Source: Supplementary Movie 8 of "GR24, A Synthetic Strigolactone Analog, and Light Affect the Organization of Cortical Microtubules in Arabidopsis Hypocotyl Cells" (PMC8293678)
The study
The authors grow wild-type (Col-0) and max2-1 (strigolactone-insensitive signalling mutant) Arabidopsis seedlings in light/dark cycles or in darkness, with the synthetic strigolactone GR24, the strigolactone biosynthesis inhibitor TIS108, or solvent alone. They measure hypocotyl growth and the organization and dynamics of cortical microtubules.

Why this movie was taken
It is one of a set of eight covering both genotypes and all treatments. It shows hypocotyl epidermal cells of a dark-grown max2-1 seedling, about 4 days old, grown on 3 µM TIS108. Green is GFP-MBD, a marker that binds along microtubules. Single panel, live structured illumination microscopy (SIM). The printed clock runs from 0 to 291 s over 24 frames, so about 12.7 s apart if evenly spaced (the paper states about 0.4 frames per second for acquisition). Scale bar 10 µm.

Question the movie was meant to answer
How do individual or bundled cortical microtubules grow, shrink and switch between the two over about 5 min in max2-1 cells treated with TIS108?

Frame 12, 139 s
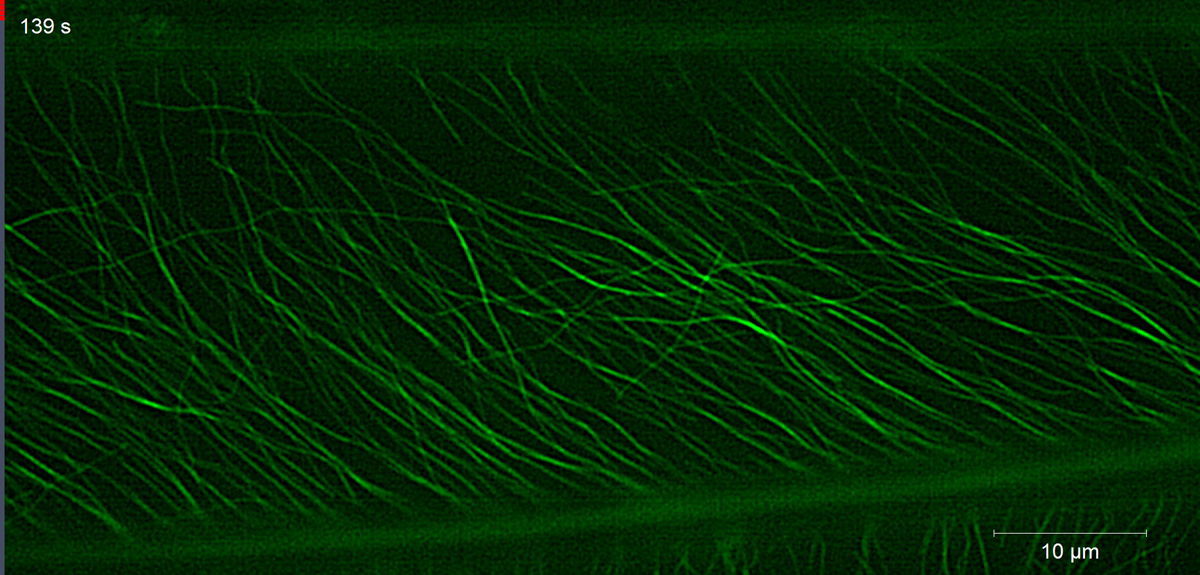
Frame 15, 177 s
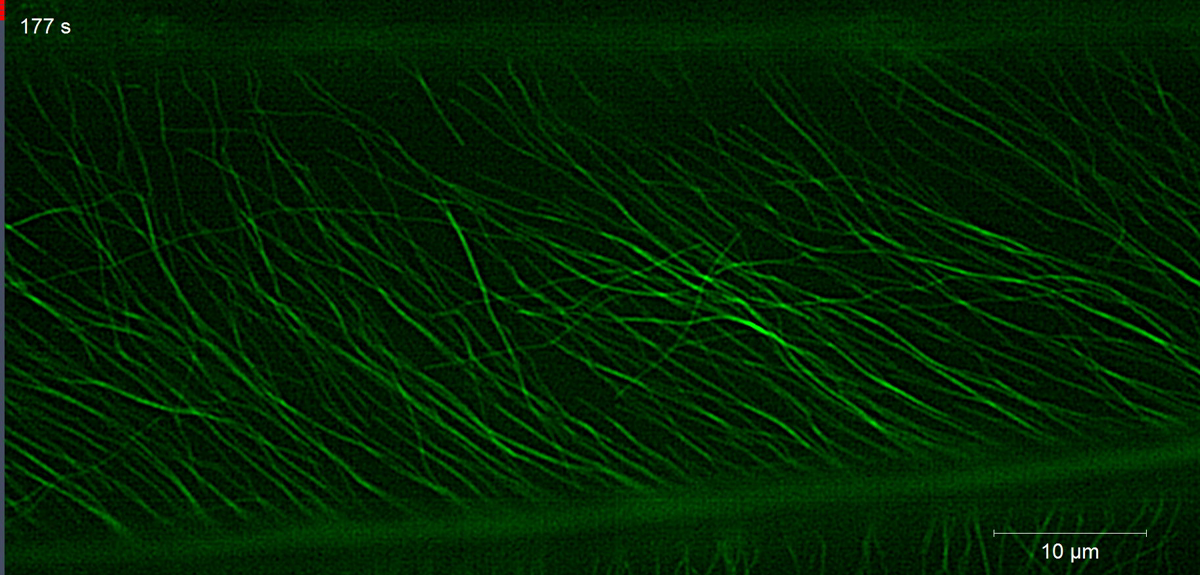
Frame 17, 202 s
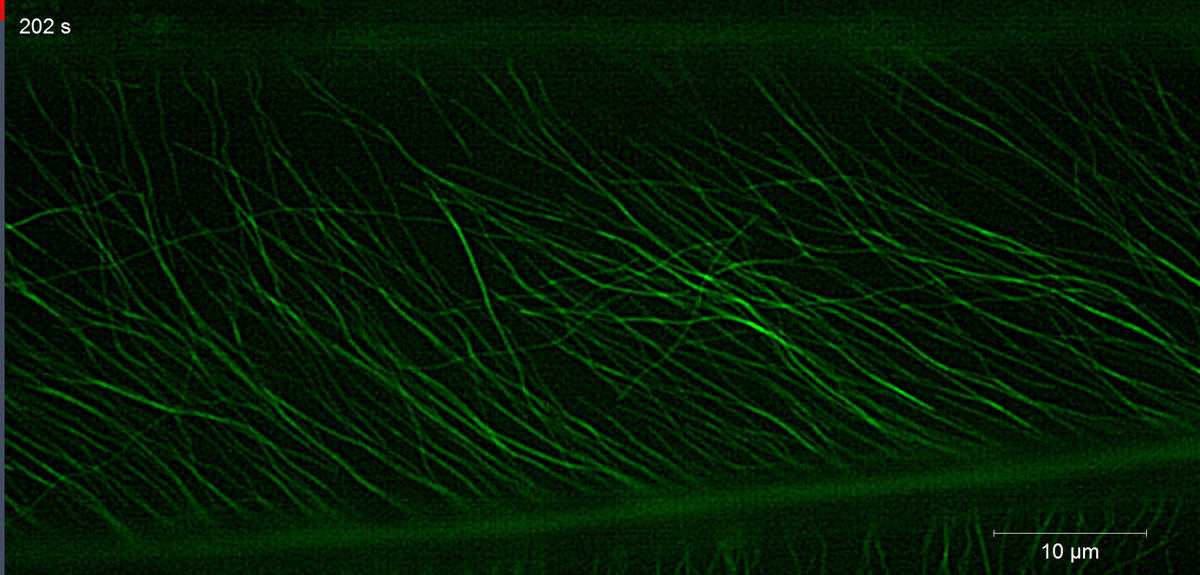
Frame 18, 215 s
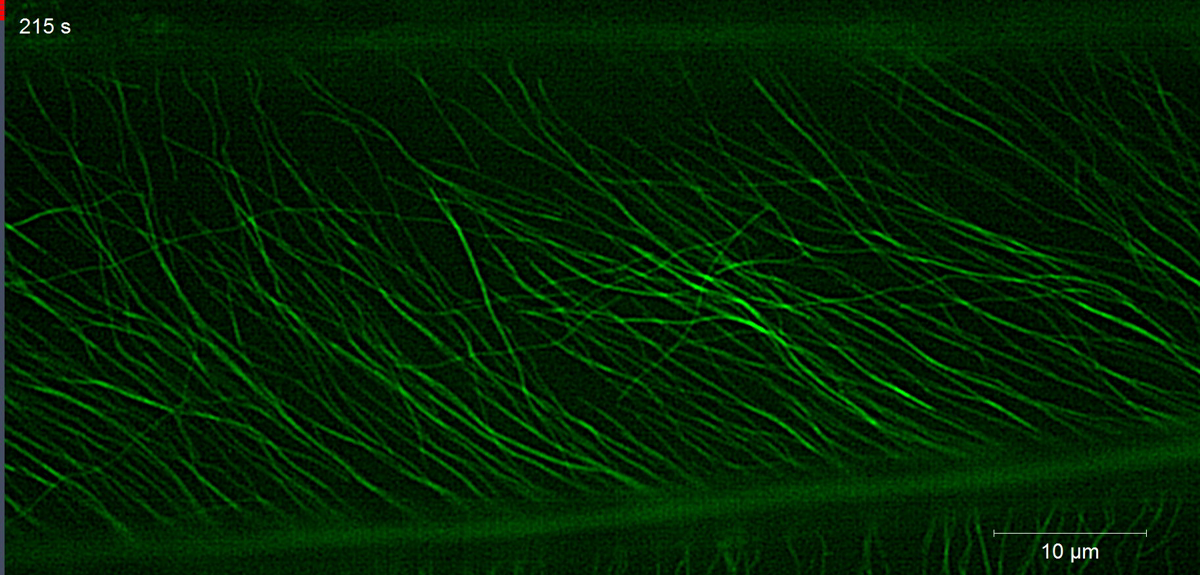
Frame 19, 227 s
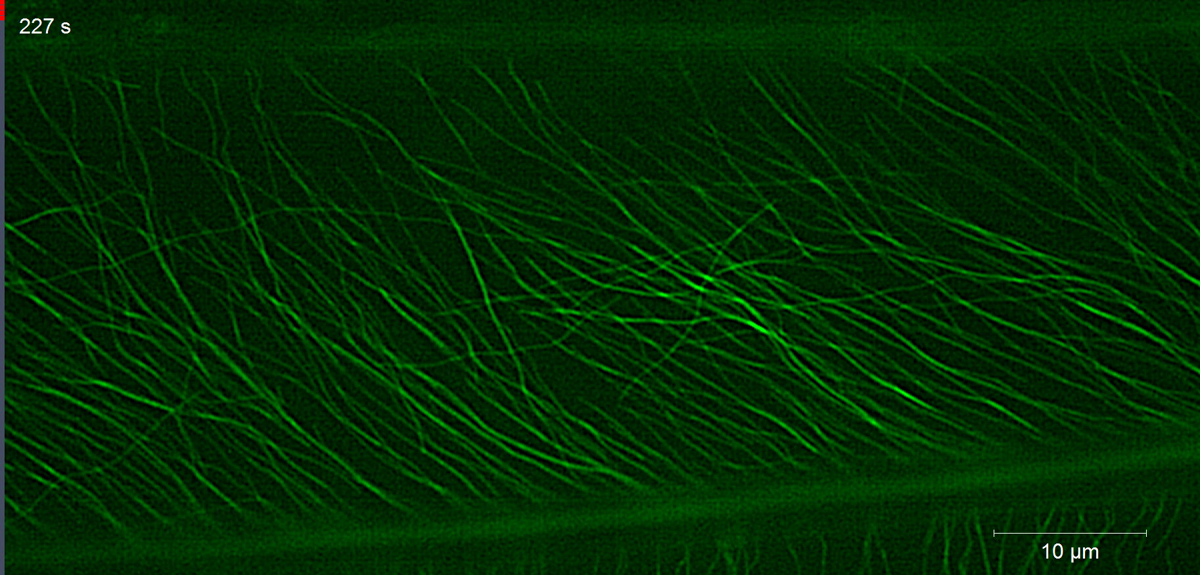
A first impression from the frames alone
Shrinkage stops at a bundle crossing and regrowth starts there on a different course. Seen: the steep end loses about 8 µm in one step, but the loss stops just above the brightest crossing and the part below stays. From about 151-177 s polymer rises from that stump, leaning roughly 25° more toward the cell's long axis, and grows for over a minute. Known: rescue factors such as CLASP and nucleating γ-tubulin complexes both sit on cortical microtubules. Inference: the crossing may act as a stop-and-restart site, either by rescue or by new nucleation, so a lost track would be replaced at a new angle. This offers a local way to change array direction without a new microtubule elsewhere. It is a single event, and a chance stop is possible.

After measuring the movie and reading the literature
Microtubule shrinks back, regrows on a slanted path
In one plant cell a microtubule lost about 8 µm in one frame interval and new polymer then grew from its stump on a more slanted path; this one event looks like ordinary rescue or branching, and nothing shows that the nearby crossing caused it.

First, what cannot be settled: this is one event, without markers, at 12.6 s per frame. The tests the idea needs, many stops scored against chance and a view of the cutting, branching and rescue proteins, cannot be run on this movie.

What is seen is sound. A steep microtubule in a dark-grown max2-1 cell on TIS108 lost about 8 µm between frames 11 and 12 and left a stump about 2.3 µm above the brightest bundle crossing. From frame 14 polymer extended from the stump, lighting successive stretches in order at about 3.5 µm/min. That course was dark before, and leans 17° to 31° from the old one.

Two details change the story. A second microtubule arrived from the left and merged with the new track about frame 18, when contrast doubled; it came too late to explain the first regrowth. And the link between stump and new track faded to nothing by frame 21, which plain rescue does not predict and a released branch or cut microtubule would.

Did the crossing matter? The lost stretch held 4-9 other crossings that did not stop it. Counting all clear crossings, 50-98% of positions lie as close to one as the stop does. Counting only the brightest, the figure is 11-31%, so a role for strong crossings is not excluded. The loss, about 36 µm/min, is about 3.3 SD above the paper's mean shrinkage, so the upper piece may have been cut or come away.

In mock-treated max2-1 (Video 5, one event) an isolated end pulled back, paused and regrew about 12° off course, with the nearest other filament 1.57 µm away. There, neither a visible crossing nor TIS108 was needed. No restart at a crossing was confirmed in five other movies, but the search scored only 22 stumps and missed the present event unless given it.

The paper pools rescue frequencies and rates, and its kymographs for this movie come from other places. The nearest work I opened, a review of katanin targeting (PMC10095862), already covers cutting at crossovers, CLASP-protected regrowth, rescue at repaired sites and release of branches. I judge ordinary rescue most likely (about 0.45), branching or cutting next (about 0.2 each), and a crossing-specific restart unproven (about 0.1). What is left as new is a detail seen once.

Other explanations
(a) Branch nucleated at or near the stump, then released (about 0.2). FOR: base separates 6-7 frames after appearance. AGAINST: contiguous with the stump tip; 17-31° is below the typical ~40° branch, though branch angle against the mother was not measured. Untested: needs a γ-tubulin marker. 
(b) Katanin cutting at a crossing with the new plus end regrowing, or the upper piece detaching (about 0.2). FOR: one-step loss of about 8 µm, about 36 µm/min against 10.84±7.70 and above the plotted whisker of about 27 for this condition; base lost soon after the second microtubule crossed it (about frame 18). AGAINST: no gap is resolved before the loss. Untested at 12.6 s sampling. 
(c) The crossing is a stop-and-restart site (about 0.1). Chance test: counting all clear crossings, 50-98% of positions on the path lie as close to one as the stop does, so closeness is expected. Counting only the brightest ones, 11-31%, and for the first reader's own crossing about 12% of the path is as near: suggestive at most, N = 1. These cut-offs were chosen after the fact. 
(d) Unrelated microtubule already on the new course: not seen before the collapse; one does join from about frame 18. 
(e) Display artefact: rejected, since neighbours persist and the loss lasts.

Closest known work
Nearest opened: PMC10095862 (review). Crossovers attract katanin; under blue light new plus ends are protected by CLASP and resume growing, building arrays in a new direction; GTP-tubulin patches and free-tubulin incorporation at crossovers; rescue at repaired damage sites; branches at about 40°, later released. Same: cut or stop at crossings, regrowth, reorientation. Different: here one event, no markers, regrowth off the old course. 
PMC8211667 (opened): branch release by katanin; cutting at crossovers with fast plus-end and slow minus-end loss. 
PMC5443160 (opened; Arabidopsis live imaging including SIM): cutting at crossovers absent in ktn1-2; rescue frequency lower there. 
PMC6314540 (Lindeboom 2019, CLASP): could not be opened, known only through the review. 
PMC7280784, PMC3260198 (not opened; abstracts): repair or GTP-like islands promote rescue in vitro. 
Left as new: only the detail that the regrown polymer left the old course by 17-31° and then separated from its stump, seen once.

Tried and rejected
Drift, saturation and background jumps as causes. A microtubule on the new course before the collapse. The left microtubule as source of the first regrowth: its tip was still short of the junction in frames 14-16. Automated search in six movies: 31 stumps scored (9 here, 22 elsewhere); the loss detector missed this event, which was scored only when entered by hand, so absence elsewhere is weak evidence. Of 6 automatic candidates inspected, 1 (Video 5) was a clean off-course regrowth. My first crossing count (about 15) was wrong for the lost stretch and is corrected to 4-9.

